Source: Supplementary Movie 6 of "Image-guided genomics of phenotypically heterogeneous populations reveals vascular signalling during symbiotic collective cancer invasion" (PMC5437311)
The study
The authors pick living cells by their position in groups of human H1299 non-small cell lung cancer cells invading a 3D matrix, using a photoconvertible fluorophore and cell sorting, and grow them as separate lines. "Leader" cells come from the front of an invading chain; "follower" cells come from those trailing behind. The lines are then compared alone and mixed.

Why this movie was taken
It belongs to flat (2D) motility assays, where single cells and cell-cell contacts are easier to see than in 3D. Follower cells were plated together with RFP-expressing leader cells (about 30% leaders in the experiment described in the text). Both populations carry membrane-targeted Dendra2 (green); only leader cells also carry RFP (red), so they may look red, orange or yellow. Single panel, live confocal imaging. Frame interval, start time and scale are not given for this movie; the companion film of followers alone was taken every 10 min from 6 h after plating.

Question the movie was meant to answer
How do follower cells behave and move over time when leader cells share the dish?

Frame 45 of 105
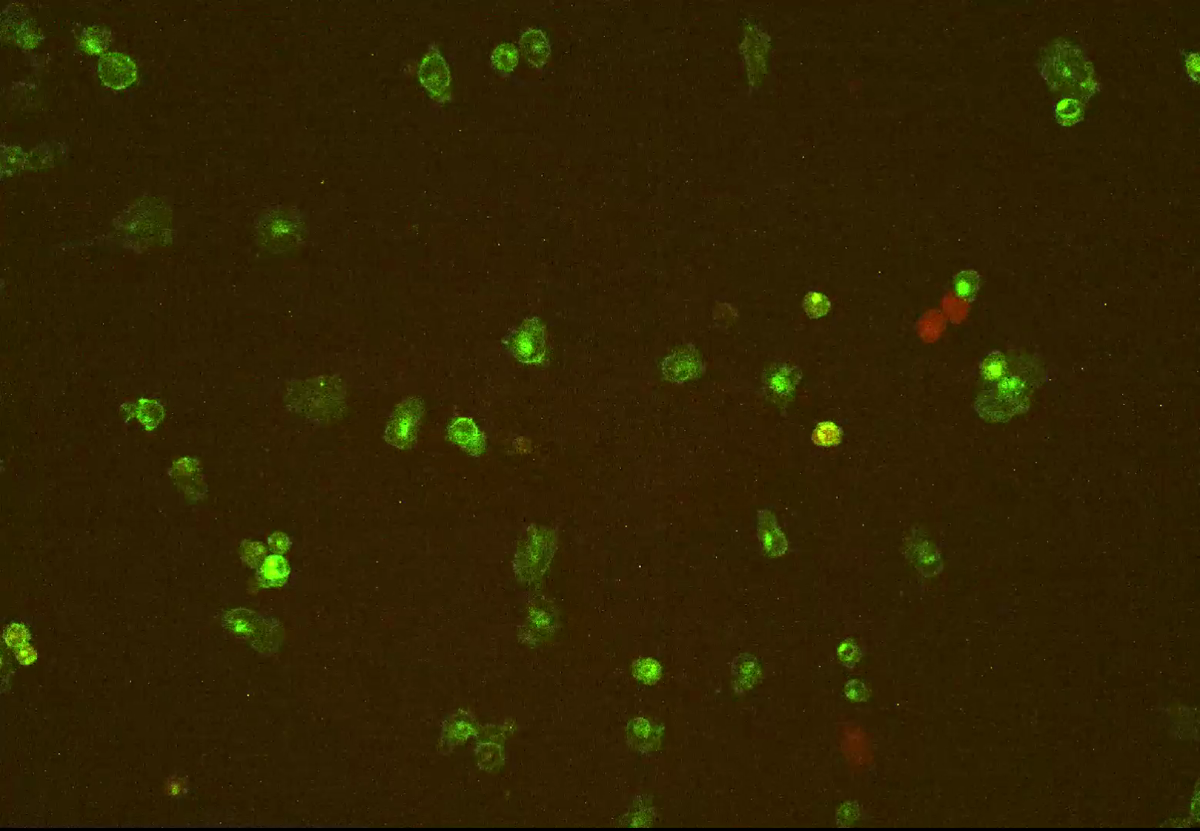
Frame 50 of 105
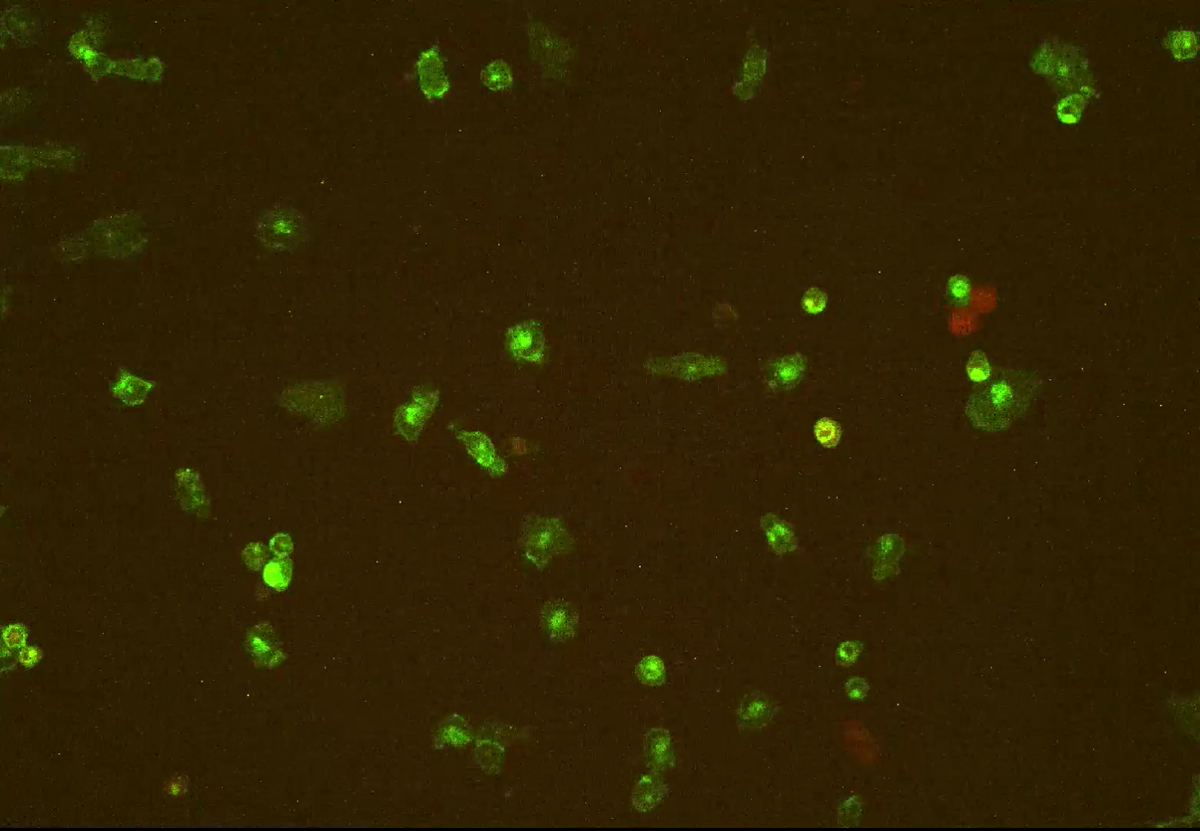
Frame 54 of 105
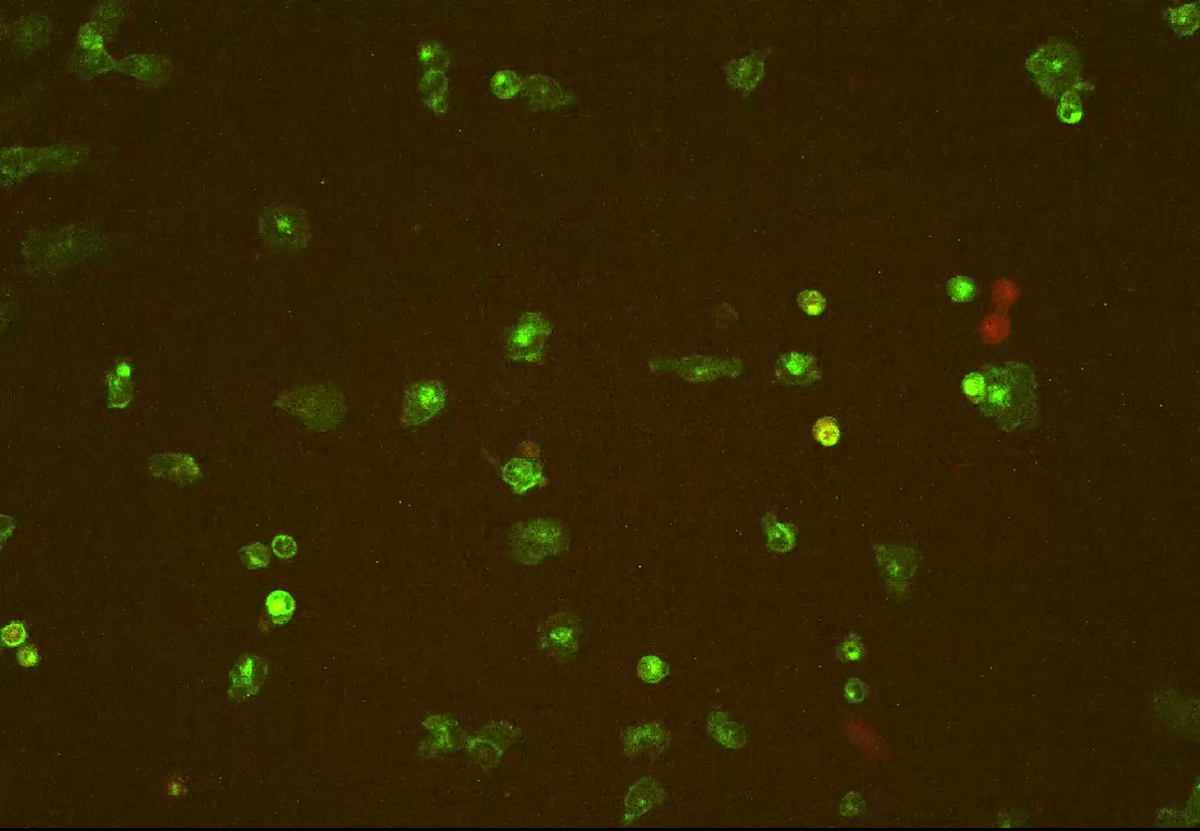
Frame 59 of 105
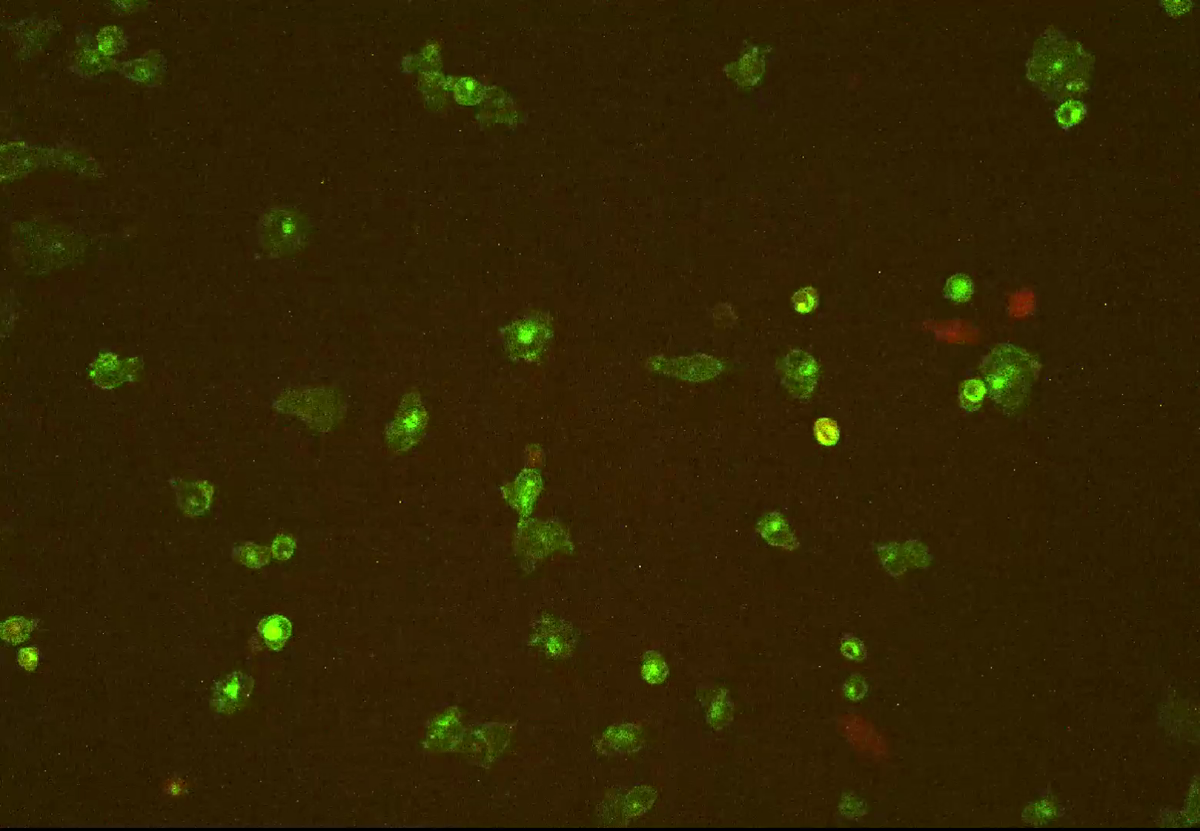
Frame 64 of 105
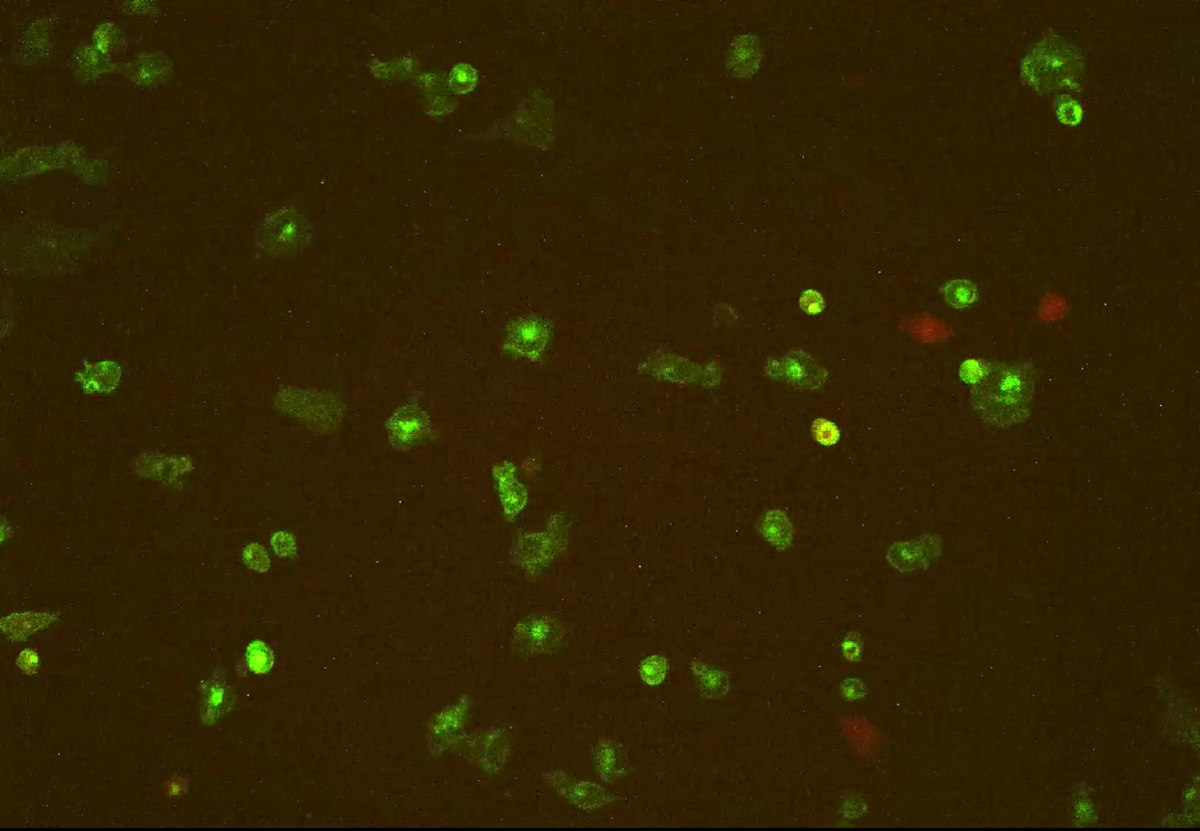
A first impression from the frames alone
A round, unspread follower travels several cell diameters with a faint RFP body on its leading side. Seen: the brightest round cell leaves the cluster around frame 54 and moves several diameters down and left by about frame 90 without visibly flattening. A faint RFP body stays against its lower-left margin, the side it travels toward, in most close-ups from about frame 42 to 87. The flat follower ahead moves the same way. The notes mention the RFP body once and conclude that no leader tows a follower. Inference: a poorly adherent follower may be carried or pulled by a weakly labelled leader, so the 'no towing' conclusion may rest on the brighter leaders only. Alternatives: the RFP body is debris or a bleb stuck to the cell, or the round cell crawls on a protrusion too thin to see, or the flat follower pulls it.

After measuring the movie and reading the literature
A round cell trails a crawling neighbour
In one pair of lung cancer cells, a round, unspread cell crosses about four cell widths behind a flat crawling cell of the same colour, possibly pulled by it, with a small red blob on its front side; no link was detected for most of the trip.

Two tests that towing needs did not succeed. A continuous link between the two cells was not found for most of the journey (4 of 21 frames above threshold in 54-78), and the round cell's path lies close to the flat cell's earlier path, so towing and unaided following cannot be separated by route. What follows concerns one pair of cells in one movie.

The observation is real. The brightest round cell of a lower-left cluster leaves its neighbours and travels 117 pixels, about four of its diameters, from frame 54 to 92 while staying round. The other 8 compact cells with valid tracks moved at most 39 pixels in any window of that length, so drift and flow are unlikely. A small red body stays at its edge on the leading side, and was there from frames 17-18.

The first reader suspected that the red body is a weak leader doing the pulling. It moves at the same moment as the round cell and after the flat cell, is small, and shows no protrusions. Other dim red objects exist in the field, and no nuclear stain is available, so a weak leader is unlikely but not excluded.

The flat, green-only cell ahead moves first. Its changes of velocity lead by two to three frames in both halves of the trip; only 2 of 342 pairings of other cells score as high, and none of the 50 near pairs. Before that, the gap grew from 58 to 90 pixels, and the round cell then jumped about 27 pixels while its neighbours stayed still. At frames 88-92 a visible neck joins the two cells, through the red body.

Against this, the lag needs smoothing (unsmoothed 0.24; strict null p 0.05). A strong bearing correlation I first counted as support was shared tracking noise: 0.87 falls to 0.02. The relation between stretch and next step also weakened. In Movie 5 the one follower-follower link followed was gone within a few frames and carried nothing.

My reading is that towing by the flat follower is the better explanation, about 55%, with unaided following the main rival. Seen: positions, order of movement, jump, late neck. Untested: force, a link too thin to resolve, and the body's origin. The paper attributes follower movement to a soluble factor and, in the text and figures read, mentions no such pairs. Stretched and recoiling links between tumour cells are known (PMC9030013), so this is at most one new case of familiar mechanics. Faster imaging with a z-stack, then cutting the neck, would decide.

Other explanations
1. Round cell follows by itself (tail following, or protrusions too thin to see): about 28%. For: runs a median 9.7 px from the flat cell's earlier path and no link seen in most of 54-78; a lag fits. Against: stays compact, no lamella; one jump larger than usual; 8 of 8 other compact cells moved no more than 39 px in any comparable window.
2. Red body is a weak leader that pulls (first reader): about 8%. For: on the leading side, moves with the round cell; other dim red objects exist, so low brightness alone does not exclude a leader. Against: no lead over the round cell (peak at lag 0), lags the flat cell, small, no spreading or protrusion seen. No nuclear stain: untested.
3. Shared cue or coincidence: about 8%. Against: decoys and pair null; 2 of 342 pairs do match by chance.
4. Drift, flow or splicing: about 1%; the other compact cells stay.

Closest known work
Nearest opened: PMC9030013 (passages): mesothelioma cells moving apart stretch joining tubes until they break, remnants recoil like an elastic band. Same: linked motile tumour cells. Differs: passages read report no dragged partner.
PMC8918985 (passages): non-sticky keratocytes bridge leaders and followers; cell sheets, leader speed not significantly changed.
PMC7213982 (passages): Dictyostelium tail-following pairs; both cells crawl, which matches rival 1.
PMC6364505 (passages): amoebae carry particles; cargo not a cell.
PMC11360141 (abstract only): leading-row traction pulls attached rows in Xenopus.
PMC5437311 (source, opened): this movie, no such event described.
What is left as new: one possible case of a follower-type tumour cell hauling an unspread neighbour.

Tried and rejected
Frame-to-frame bearing correlation 0.87: shared jitter, 0.02 when guarded. Stretch predicting next step: 0.63 to 0.31. Continuous link in 54-78: not found, though the test finds the neck at 88-92. Towing versus path following: not separable here. The signal in 80-87 may include the flat cell's edge, since the gap is shorter then. A 153 px compact track elsewhere was a tracking artefact. Round cell as hidden leader: red/green 0.32-0.33 (frames 60-84), high end of green cells, below yellow cells, probably bleed-through. Body tracking after 88 failed.

